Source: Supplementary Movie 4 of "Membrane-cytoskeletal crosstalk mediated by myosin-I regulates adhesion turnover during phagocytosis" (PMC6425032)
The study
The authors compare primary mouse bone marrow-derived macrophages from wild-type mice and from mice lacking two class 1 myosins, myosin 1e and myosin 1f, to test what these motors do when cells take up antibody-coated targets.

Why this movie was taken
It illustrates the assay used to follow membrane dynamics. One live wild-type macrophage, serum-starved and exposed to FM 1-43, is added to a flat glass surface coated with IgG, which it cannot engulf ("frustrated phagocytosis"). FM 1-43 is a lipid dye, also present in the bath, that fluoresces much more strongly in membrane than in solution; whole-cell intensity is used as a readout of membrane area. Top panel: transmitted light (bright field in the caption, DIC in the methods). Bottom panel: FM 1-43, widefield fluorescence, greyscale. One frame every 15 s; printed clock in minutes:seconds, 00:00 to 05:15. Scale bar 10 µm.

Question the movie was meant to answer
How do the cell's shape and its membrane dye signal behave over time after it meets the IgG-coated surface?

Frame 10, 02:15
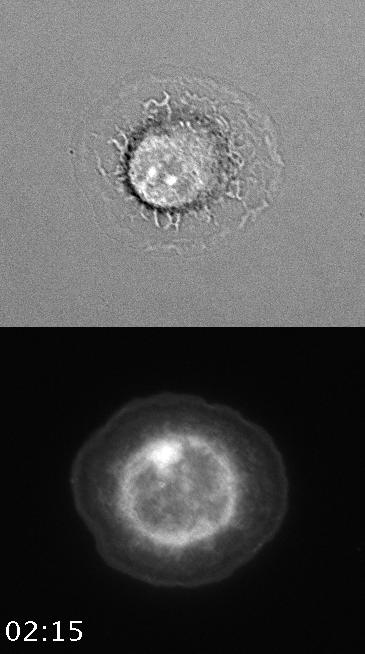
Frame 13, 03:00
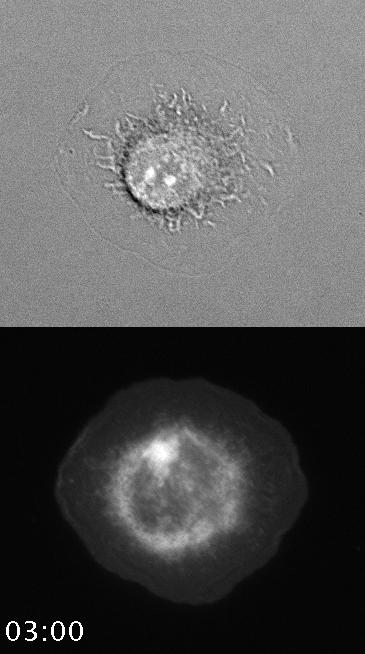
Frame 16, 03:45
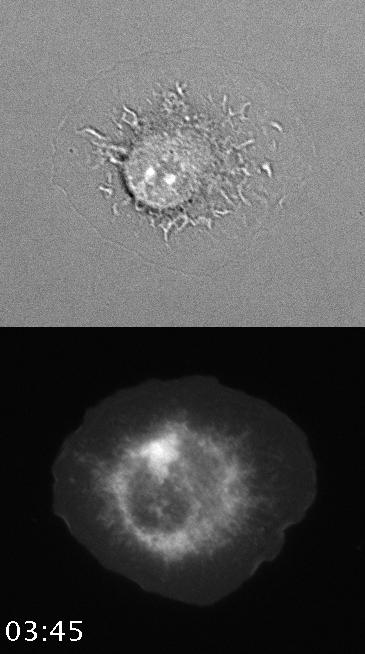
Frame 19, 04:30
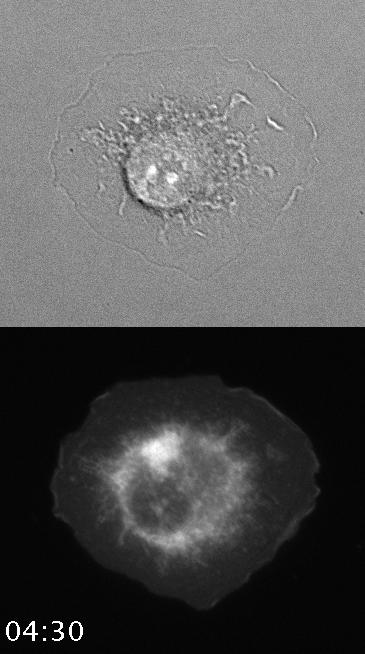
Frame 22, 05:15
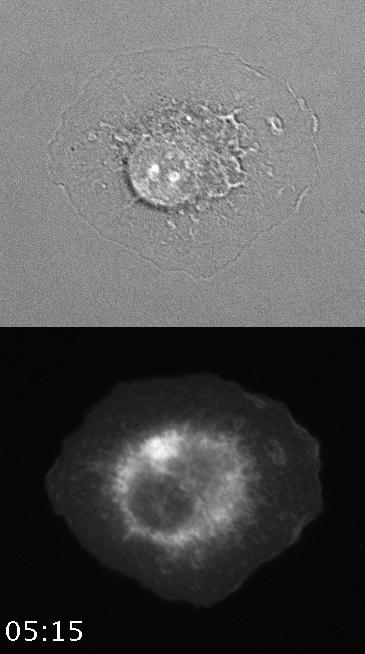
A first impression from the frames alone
Visible surface folds remain when spreading stalls, then collapse without matching area gain. Seen: ridges around the body reach farthest at about 03:30-03:45, just as the footprint stops growing, and afterwards many shorten or become granular while the edge gains only a few percent. Known: class 1 myosins and ERM proteins link membrane to cortical actin. Inference: these folds may be a locked reserve held by actin or membrane-cortex linkers, so membrane in hand is not the same as membrane available. They might instead be actively built actin ruffles that never were a reserve. Their later loss without spreading could mean retraction into the body or uptake.

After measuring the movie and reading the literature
Cell-surface ridges outlast spreading, then break up
In one immune cell on an antibody-coated surface, wrinkle-like ridges around the body were most extensive as spreading slowed and then looked shorter, but a small focus shift could explain part of that loss and nothing shows that they are a locked membrane reserve.

A macrophage meeting a surface it cannot swallow flattens and stops. The first reader saw folds around the body reach their greatest extent as it stops, then shrink with little gain in footprint.

The tests the locked-reserve claim needs cannot be run here: no actin, linker, tension or knockout data accompany this cell. Nor does 'collapse' pass its focus test. One pixel of blur removes as much ridge length as the whole late fall (115 to 59 µm), and ridges fade as specks used as focus references sharpen; for one of two specks this survives differencing. Membrane dye shows no fall: ridge-like FM structure rises from 186 to 265 µm, though internal membrane may contribute.

What stands, in 1 of 1 cell, is the timing in transmitted light. The footprint grows 24% between frames 11 and 16 and 4.4% afterwards; ridge length peaks at 03:45. The ridges increase while the cell spreads, so they are not simply drawn down. They carry membrane dye in 12 of 12 frames, but away from the body only about 1% of lamella membrane, a rough lower bound. An assumed ridge height of 1 µm would instead balance the late footprint gain, so 'no matching area gain' is not established.

Ridges are a mixture. Of 43 far tracks, 31 last at most two frames and 12 last a minute or about that, one for ten frames. Persistence is therefore partly real, and also partly understated by detector fragmentation. One of 43 appears on smooth lamella, lengthens and looks like a ring at the end in both channels; the automatic hole test missed it. It resembles known macrophage ruffles that roll into macropinosomes, but actin and closure were not seen.

The order is repeated in 0 of 2 testable movies. In Movie 5, a RAW cell, ridges become sparser while the edge still advances, and total length does not clearly fall. Movie 3 lacks long-lived ridges.

Supplementary Fig. 4e shows this cell to 04:30, ridges included, but the paper plots dye, area and edge speed only. Wrinkles as a reserve, and linkers that hold them, are established ideas in neutrophils.

Verdict: timing confirmed in one cell, collapse uncertain, locked reserve unsupported. Ordinary dynamic folding and ruffling, with some focus drift, is the best reading. Z-stacks of actin and membrane across the stall would decide: ruffles predict actin-rich ridges; a reserve predicts flattening and edge advance when linkers are released.

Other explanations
Late fall mainly a focus or contrast effect (about 30%). For: 1 px blur reproduces the full fall; speck correlations, one surviving differencing; FM ridges do not fall. Against: individual ridges change shape in both channels, one of two specks loses its correlation after differencing, focus shift uncalibrated.
Locked reserve held by actin or linkers (about 8%). For: folds exist at the stall, 12 of 43 tracks persist for about a minute or longer, neutrophil precedent. Against: ridge length increases during spreading; far-ridge membrane is about 1% of the lamella. Needed tests, all impossible here: actin, ezrin and myosin imaging, tether force across the stall, acute actin loss, dKO fold timeline.
Reserve used for the last edge gain (about 7%). A 57 µm² footprint gain needs about 114 µm² in two sheets; 56 µm of lost ridge with assumed 1 µm height and two sides would give about 112 µm², so no geometric mismatch is proven. Against: FM estimate of loss is only about 8 µm².
Other (about 5%): IgG-limited edge, not testable; uptake of folds, not followed and not excluded by FM. Consecutive frames all differ, so repeated frames are excluded.

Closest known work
Nearest opened: PMC5575107, live neutrophils: wrinkles estimated to supply about 150% extra membrane and lost on spreading; body stays wrinkled while the phagosome is smooth. Same: folds on the body beside a smooth contact region. Differs: neutrophils, FRAP-based, no fold time course at a stall. 
PMC6471475 (opened): review of ERM-held ridges released by calpain; this is essentially the locked-reserve idea, in neutrophils. 
PMC8355319 (opened): macrophage ruffles, including BMDM, collide or roll into macropinosomes; 12% from mostly isolated planar ruffles. Same: resembles the one ridge-to-ring event. Differs: not frustrated phagocytosis. 
PMC9455874 (abstract only): model in which active protrusion drives phagocytic spreading. 
PMC6425032 (source, opened in part). Masters 2013 was not found and not read. 
Left as new: only the order, ridge extent peaking as IgG spreading stalls, in one cell.

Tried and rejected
Low FM threshold for area failed before frame 9 from halo; replaced by edge tracing. Sato filter saturated the body; replaced by a Hessian threshold with checked overlays. First speck position wrong, corrected. Movie 5 late counts as fold growth: rejected, overlays show granules. Ridges as optical lines without membrane: rejected. My own earlier statement that ridges turn over within about 45 s: narrowed, 12 of 43 tracks last longer. My earlier lower weight on focus: raised after the blur and differencing tests. Automatic ring detection: did not find the ring seen by eye.

